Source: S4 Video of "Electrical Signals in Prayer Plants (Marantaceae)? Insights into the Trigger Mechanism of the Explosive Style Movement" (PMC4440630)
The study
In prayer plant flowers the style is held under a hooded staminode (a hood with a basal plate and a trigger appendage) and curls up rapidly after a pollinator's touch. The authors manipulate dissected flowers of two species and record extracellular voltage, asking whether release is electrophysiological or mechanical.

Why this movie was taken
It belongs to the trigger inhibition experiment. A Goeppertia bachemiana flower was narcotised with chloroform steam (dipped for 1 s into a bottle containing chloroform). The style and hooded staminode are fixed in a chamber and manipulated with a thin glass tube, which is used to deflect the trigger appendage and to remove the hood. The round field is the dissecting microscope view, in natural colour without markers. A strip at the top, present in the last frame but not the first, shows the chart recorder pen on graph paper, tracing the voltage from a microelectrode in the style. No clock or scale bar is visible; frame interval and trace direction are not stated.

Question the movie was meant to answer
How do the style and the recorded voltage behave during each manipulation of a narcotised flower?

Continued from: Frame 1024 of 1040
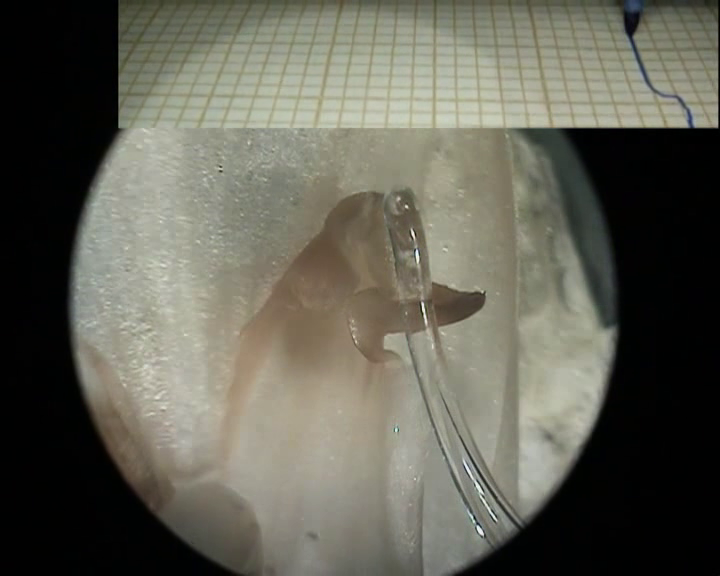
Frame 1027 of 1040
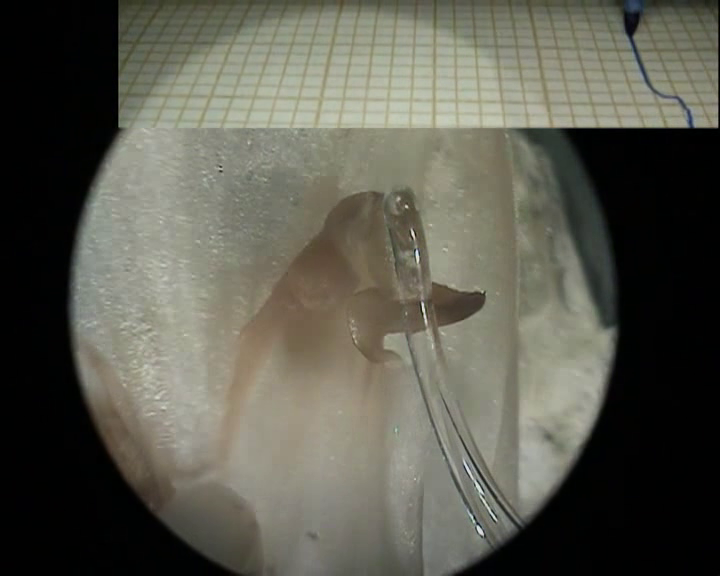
The spent style did not visibly change. Its rounded, probably curled part stays near the flower's base, and the hood and bent trigger appendage remain where the glass tube holds them. The tissue looks duller, but the chart paper darkens with it, frame by frame, so this is the start of a video fade rather than wilting or water loss.

The style's voltage also holds its post-release level, with no sideways movement of the pen. Almost no new trace has been drawn, however, so this adds little to the case for a lasting shift over a slow recovery. The quiet is what I would expect once stored tension has been discharged, but it cannot distinguish a displaced electrode from a lasting change in the style's cells, or show whether chloroform had blocked their excitability.

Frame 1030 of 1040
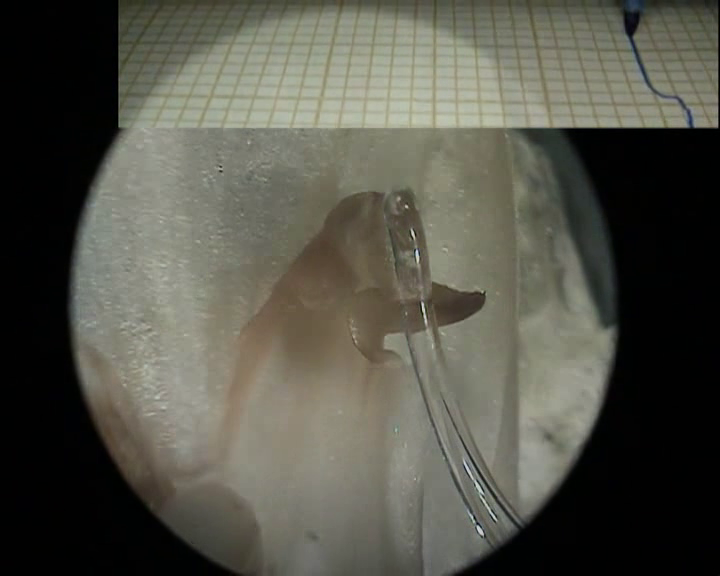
The spent style did not visibly change. Its rounded, probably curled part keeps its place near the flower's base, the emptied hood does not collapse, and the trigger appendage stays bent beneath the motionless glass tube. No second movement follows, which fits a one-shot device whose stored tension has already been discharged.

The style's voltage also holds its post-release level: the pen has not stepped sideways, and the earlier shift has hardly moved away from it. With so little new trace drawn, this neither strengthens nor weakens the case for a displaced electrode over a lasting change in the style's cells. It likewise says nothing new about whether chloroform had blocked excitability, because a style that has already sprung can no longer test the release.

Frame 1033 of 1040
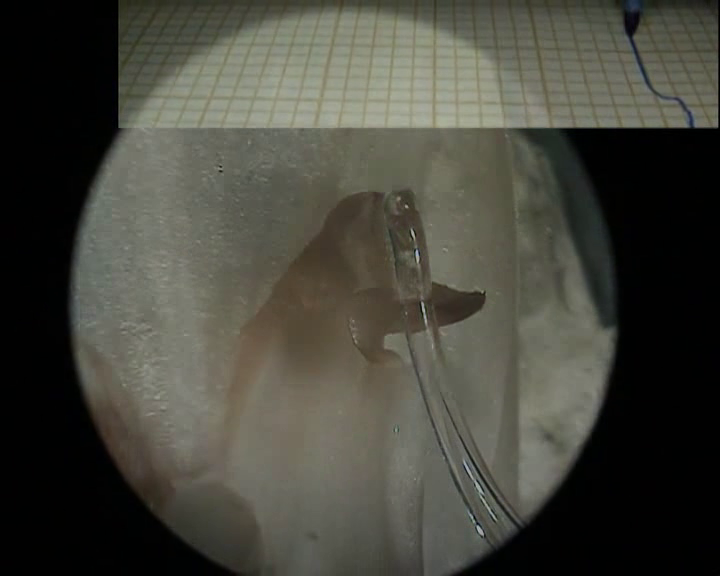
The spent style did not visibly change. Its rounded, probably curled part keeps its outline near the flower's base, and the emptied hood and bent trigger appendage stay where the glass tube holds them. The tissue looks duller, but the chart paper and the background beyond the flower dim with it, so this is a video fade rather than browning, wilting or chloroform damage.

The style's voltage also holds its post-release level, with no sideways step at the pen. So little trace has been added that this cannot separate a displaced electrode from a lasting change in the style's cells. The mechanical reading therefore still rests on the earlier release during the strong pull, and whether chloroform had blocked excitability remains unanswered.

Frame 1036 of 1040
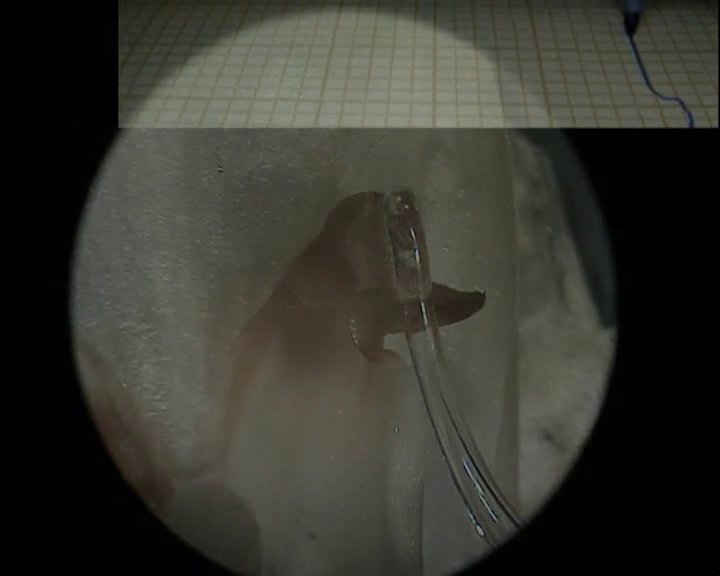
The spent style did not visibly change. Its rounded, probably curled part stays near the flower's base, and the emptied hood and bent trigger appendage keep their positions under the motionless glass tube. The flower and chart paper continue to darken together, so this is the video fading out rather than tissue browning or wilting.

The style's voltage shows no return toward its pre-release level, since the pen has not moved sideways, but almost no new trace has been drawn. The recording therefore ends without showing whether the shift would eventually recover, and a displaced electrode and a lasting change in the style's cells both remain possible. The stable, curled posture still fits a one-shot release of stored tension, while chloroform's effect on excitability stays untested here.

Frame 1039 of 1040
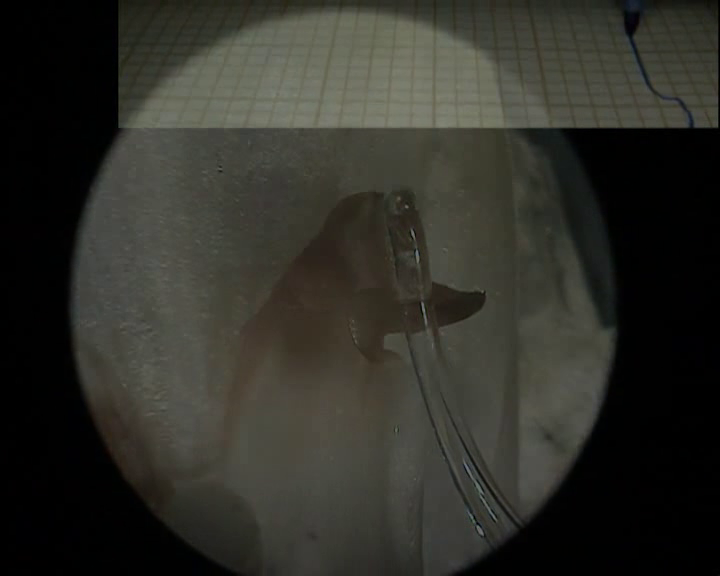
The spent style did not visibly change before the recording ended. Its probable curled part stays near the flower's base, and the emptied hood and bent trigger appendage remain under the motionless glass tube. The further dimming affects flower and chart paper alike, so it is the closing video fade rather than a tissue response.

The style's voltage shows no new sideways step, and the post-release shift has not visibly reversed. With so little trace added, a displaced electrode and a lasting change in the style's cells both remain possible.

The movie's firmest result is therefore that a chloroform-treated style kept enough stored tension to spring when the strong pull displaced its hood, after failing to release under weaker trigger deflection. That favours a mechanical latch, but without an untreated flower pushed in the same way, it cannot show whether chloroform changed the response to touch.

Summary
The prayer plant style works as a one-shot spring, held under tension by the hooded staminode until its restraint is displaced. Times are frame numbers, because the frame interval is unknown. The narcotised style stayed locked at rest (1–133). The glass tube then deflected the trigger appendage (from about 150) and held it bent outward (241–571), without release. The tube then slipped back over the hood (573–577). The appendage rolled but stayed bent, and the style's voltage made one small step right after the slip.

A second outward pull (from about 735) moved the appendage tip nearly twice as far from rest as the first and drew the tissue at its base aside. The style sprang free and curled between 809 and 813, so chloroform had left it usable elastic stress. Its probable curled part settled by about 860 and did not uncurl. The voltage made its largest shift just after the swing (from 815), drifted until about 860, and did not return before the closing fade (1023–1039).

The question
The movie answers this partly. During the first deflection and hold, the narcotised style did not move and its voltage showed no spike. The pen crept by only about a twentieth of its later shift, while a paper crease was lifting it. Small voltage changes followed the tube's slip (577) and the handling during the second pull (735–809), without curling. The pen was still while the style sprang, and the large sustained shift came afterwards.

This favours mechanical unlocking, with the voltage shift as a probable consequence of bending or electrode displacement. A later paper from the same group also describes the release as mechanical (PMC6309734). In the study's companion movie of trigger deflection in the other species, *Donax*, the voltage also shifts as the style releases, so such a shift is not peculiar to this narcotised flower. That shift turns back only well over 200 frames after release, so the lack of recovery here may reflect a short record. The second pull was probably the hood-removal step, but the hood was only displaced, not taken off in view. With no untreated flower of this species handled in the same way, chloroform's effect on touch sensitivity remains unknown.

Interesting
1. The latch held through a long deflection in which the basal tissue hardly moved, then failed when that tissue was drawn aside about two-thirds as far as the appendage tip (241–571, 735–813). Release may need a threshold displacement of the hood's base rather than bending of the appendage alone. Moderately sure; pull direction also changed. Force-controlled deflection at several angles and speeds, with and without chloroform, would test this.

2. The slow part of the voltage shift ended at about the time the curled style stopped settling (815–860). An electrode carried by the settling style would explain this. So might water redistribution after the elastic recoil: in this species, released styles show a stretched upper epidermis that recoils and lower tissue that takes up water (PMC6309734). Low confidence, because gravity and pen lag could contribute. High-speed imaging, cell-volume measurements and a second electrode would help.

3. The appendage stayed bent when the tube slipped back, recovering only about a fifth of its deflection (573–706). Its tissue may recover slowly or yield, perhaps through chloroform-lowered turgor. Low confidence, because the tube may still have loaded it. Fully unloading treated and untreated appendages and tracking their recovery would distinguish these.

